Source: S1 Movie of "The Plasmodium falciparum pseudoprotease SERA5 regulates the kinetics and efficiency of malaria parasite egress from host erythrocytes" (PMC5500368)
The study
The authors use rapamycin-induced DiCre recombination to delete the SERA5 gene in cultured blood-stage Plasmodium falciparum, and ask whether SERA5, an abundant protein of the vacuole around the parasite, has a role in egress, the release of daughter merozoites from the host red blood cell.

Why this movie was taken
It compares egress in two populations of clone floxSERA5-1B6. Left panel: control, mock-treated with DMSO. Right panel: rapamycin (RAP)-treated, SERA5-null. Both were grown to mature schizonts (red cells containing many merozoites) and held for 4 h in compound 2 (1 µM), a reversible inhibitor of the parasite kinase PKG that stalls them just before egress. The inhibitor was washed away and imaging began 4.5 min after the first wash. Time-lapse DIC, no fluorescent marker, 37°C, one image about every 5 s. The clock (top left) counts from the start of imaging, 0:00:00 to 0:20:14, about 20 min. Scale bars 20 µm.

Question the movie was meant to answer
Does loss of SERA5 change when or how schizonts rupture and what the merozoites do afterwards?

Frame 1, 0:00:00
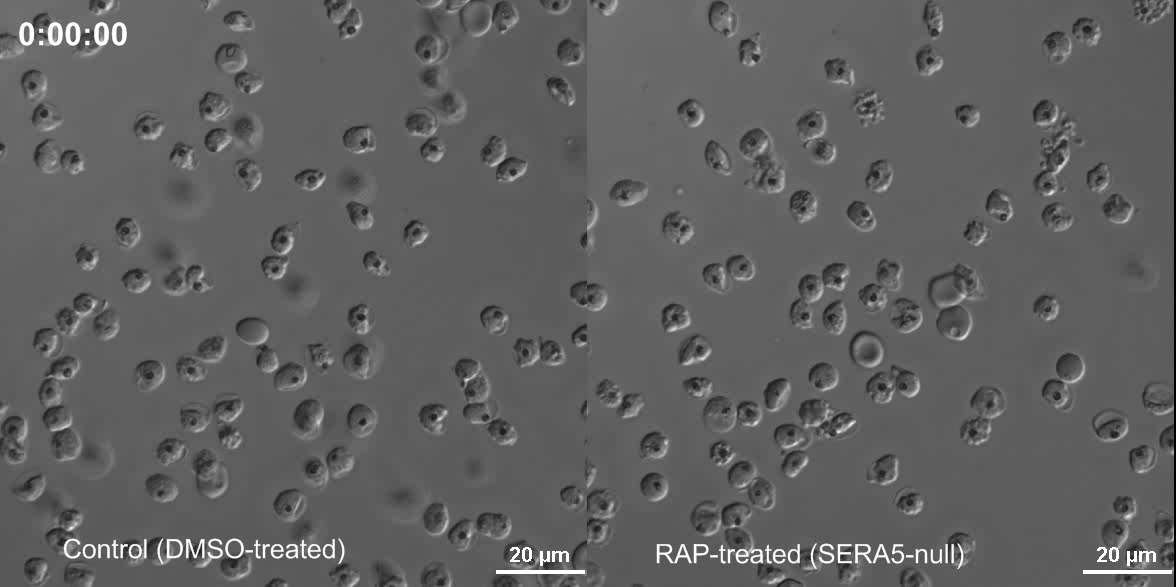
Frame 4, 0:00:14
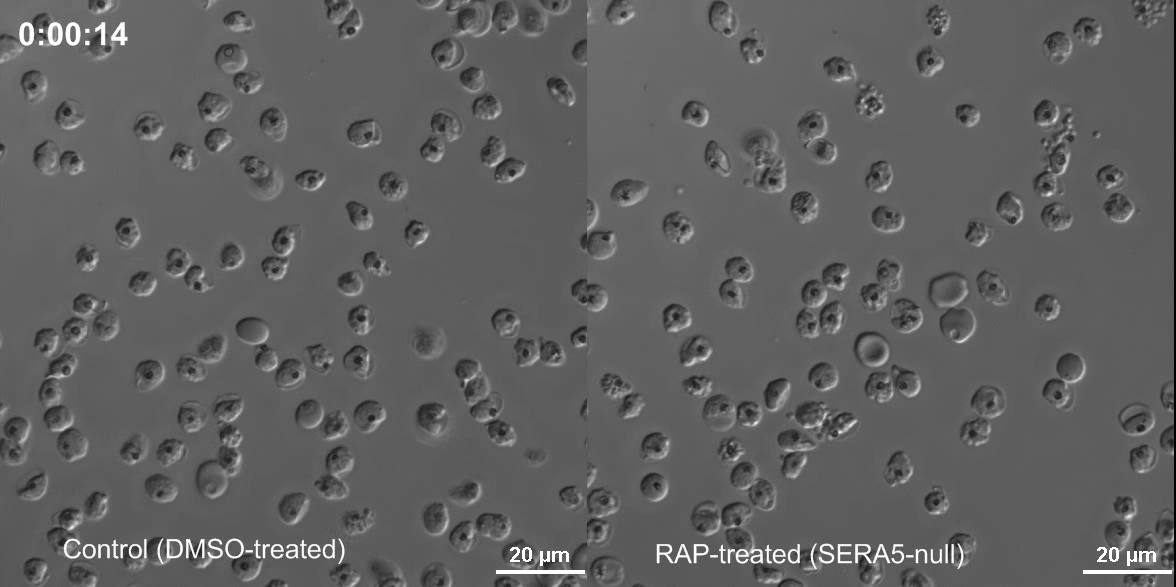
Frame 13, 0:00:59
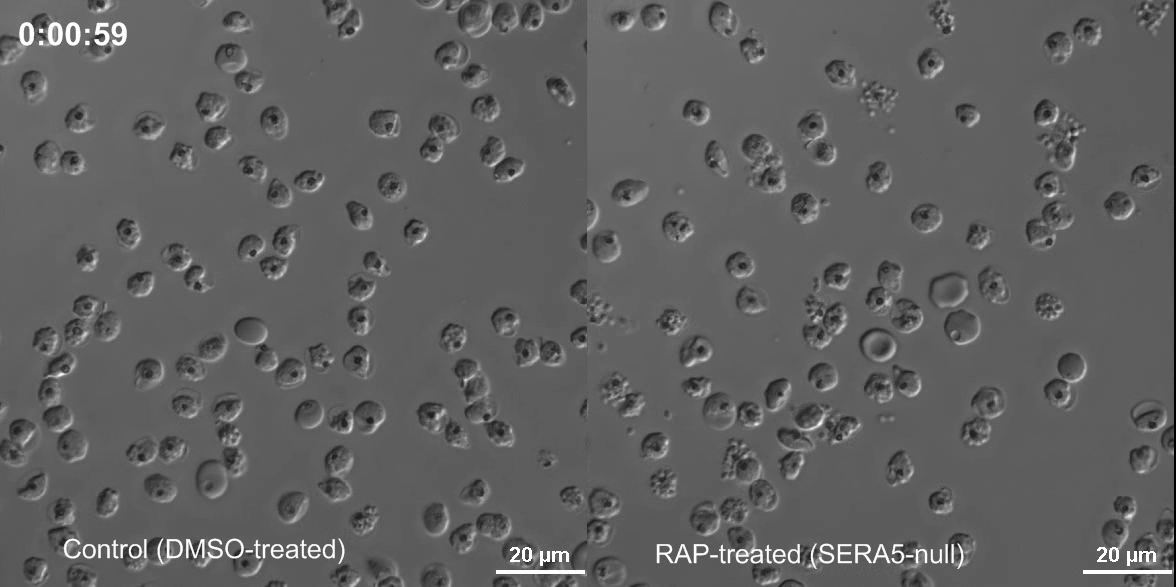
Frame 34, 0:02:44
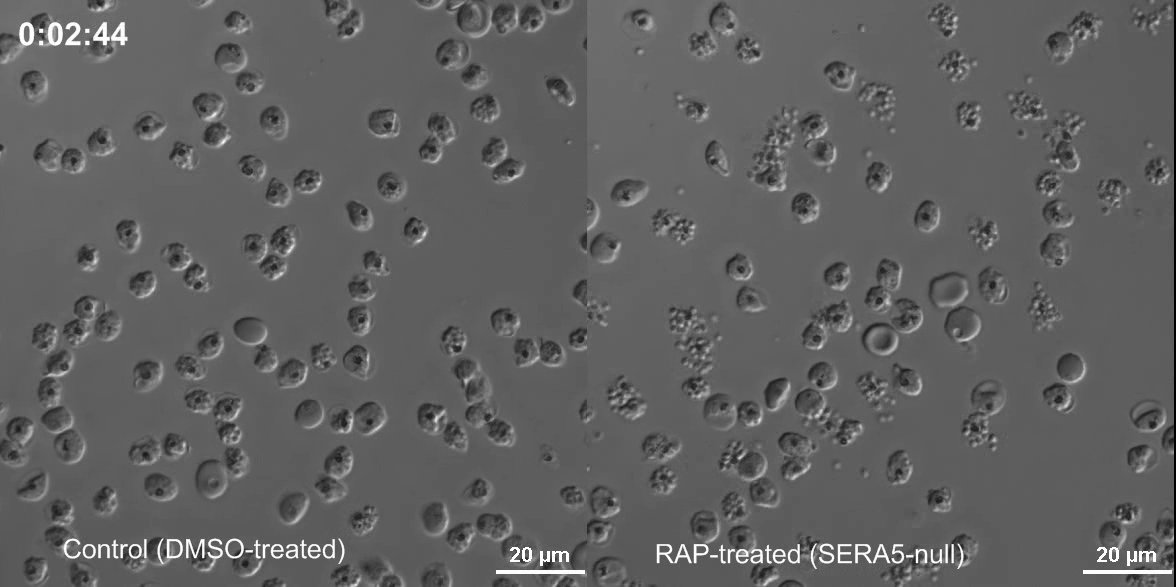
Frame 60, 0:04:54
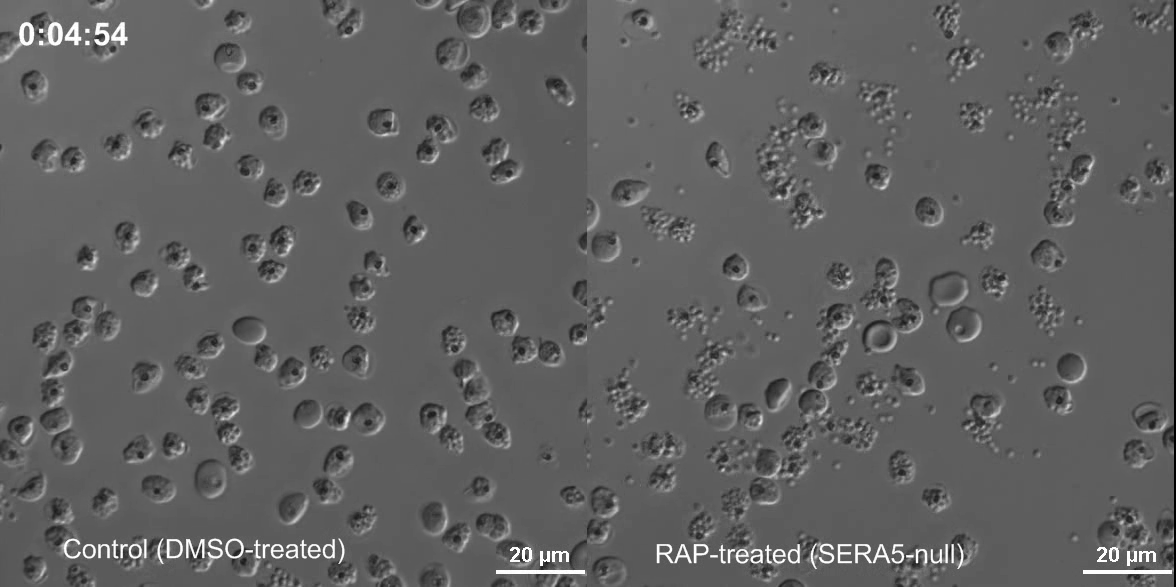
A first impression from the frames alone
SERA5-null schizonts complete egress minutes before controls, as if SERA5 restrains rupture. Seen: null schizonts open from about 0:10 and dozens are granular clusters by 2:44 to 4:34. Control schizonts stay closed until about 4:30 to 4:40. Established: PKG starts the cascade through SUB1, and both populations were released from the same reversible PKG block. Inference: losing an abundant vacuolar protein speeds a late step, so SERA5 acts as a brake rather than as an essential protease. Uneven staging or washing could mimic this in one pair of fields.

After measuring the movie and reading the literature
Parasites lacking SERA5 burst out minutes early
In this film, 26 of 43 malaria-infected cells lacking the vacuole protein SERA5 had burst before the first of 60 scored control cells did, which is the source paper's own main, quantified result.

Before a blood-stage malaria parasite leaves its red cell, the kinase PKG triggers release of the protease SUB1 into the vacuole, and the vacuole and red-cell membranes then break. The reader saw SERA5-null schizonts open minutes before controls and proposed that SERA5 restrains rupture. The film alone cannot test that cause or name the step. It can test the lead.

I scored shuffled cell strips with panel labels hidden. By 4:34 on the clock 26 of 43 null cells had ruptured and 0 of 60 controls. If every excluded cell is counted against the finding, 26 of 57 against 10 of 70 remains. The lead is in timing, not in final fraction: by 12:49, 33 of 43 and 47 of 60 had ruptured, and a few null cells were as late as controls. Null clusters are already open in the first frame, so their true onset precedes imaging. This is one field pair.

Other movies give partial support. Two null clones show open clusters at frame 1, viewed and not scored. The RAP-treated parent releases merozoites late and scatters them, but was held with a slower inhibitor. In S9, two bright rescued schizonts scatter at about frames 150 to 180, after at least three dim neighbours in the same field became clusters. S10, which should show failed rescue, is mixed in timing: one bright cell opens by frame 70, the other only near frame 150.

The paper supplies the missing replication and cause. Over three videos per arm, 179 null and 178 control ruptures average 7.9 and 13.7 min. A second inhibitor agrees. Wild-type SERA5 delays rupture in the same fields; a cleavage-defective form does not. Swapping wash or panel order was not found.

The 'late step' is less secure. Two SUB1 substrates are cut between the 2 and 6 min samples in both arms, too coarse to exclude a shift of a minute or two. With cysteine proteases inhibited, vacuole rupture is equal, 17.0 and 16.9 min, but dye entry is still slightly earlier in null, 23.7 against 27.2 min. How SERA5 acts is unknown; the authors list a SUB1 sink, a partner-enzyme regulator and a substrate shield.

The reader's finding is real and its 'brake' reading matches the paper's title result and its Fig 8 lag-phase model. The later papers I opened in passages add no new timing. Nothing is left as new, so it scores low.

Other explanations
1. Uneven washing, inhibitor carry-over or panel timing. Predicts no lead in a shared chamber. Against: paper's same-field comparison, S9, 3 videos per arm, second inhibitor. Panel or wash-order swapping cannot be tested here and I found no report of it. About 3%.
2. Null schizonts older when blocked. The paper reports equal maturation and merozoite number and same-field rescue; not excluded from S1 alone. About 4%.
3. Rapamycin effect. Against: the RAP-treated parent S3 releases merozoites only from about 11-12 min of clock and scatters them, and null clones S4/S5 have early clusters. S3 used compound 1 (slower), so it is no matched clock for S1. About 1%.
4. Within the brake explanation, SUB1 sink: SERA5 competes for SUB1, so its loss speeds other cleavages. Unchanged MSP1/SERA6 blots argue against, but sampling is coarse. About 15%.
5. Faster PKG reactivation or SUB1 discharge in null. Processed SUB1 is in null supernatant by 5 min, earlier than control, which fits either earlier discharge or simply earlier leakage; not separated. About 10%.

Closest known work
Nearest: PMC5500368, the source (opened): same observation, same reading; nothing is left as new.
PMC4671257 (2015, opened in passages): SERA5 has no important enzymatic role, proposed regulatory role in egress; held it indispensable; no null timing in the passages read.
PMC8167364 (2021, opened in passages): SERA6 activation with cofactor MSA180; cites SERA5 as important, non-essential, non-enzymatic; no new SERA5 timing in passages read.
PMC7132891 (2020 review, opened in passages): lists SERA5 and SERA6 in egress.
PMC13183284 (2026, opened, search for SERA5 only): only a citation of the source.
PMC3649973 (search listing only): PKG acts upstream of SUB1 discharge.

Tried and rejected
Whole-panel texture and frame-difference curves rise earlier in null, but coverage starts and ends at different levels; all mix settling, focus and dispersal, so none was used for timing. First strip montage was distorted and unblinded, replaced by a check. S3 rejected as a timing control for S1 (different inhibitor). S10 looked at again for failed rescue: timing mixed, 2 cells, so my earlier claim that 5 of 5 movies agree was withdrawn. Tested whether null cells also rupture in a larger fraction: no, 33/43 vs 47/60 by 12:49.

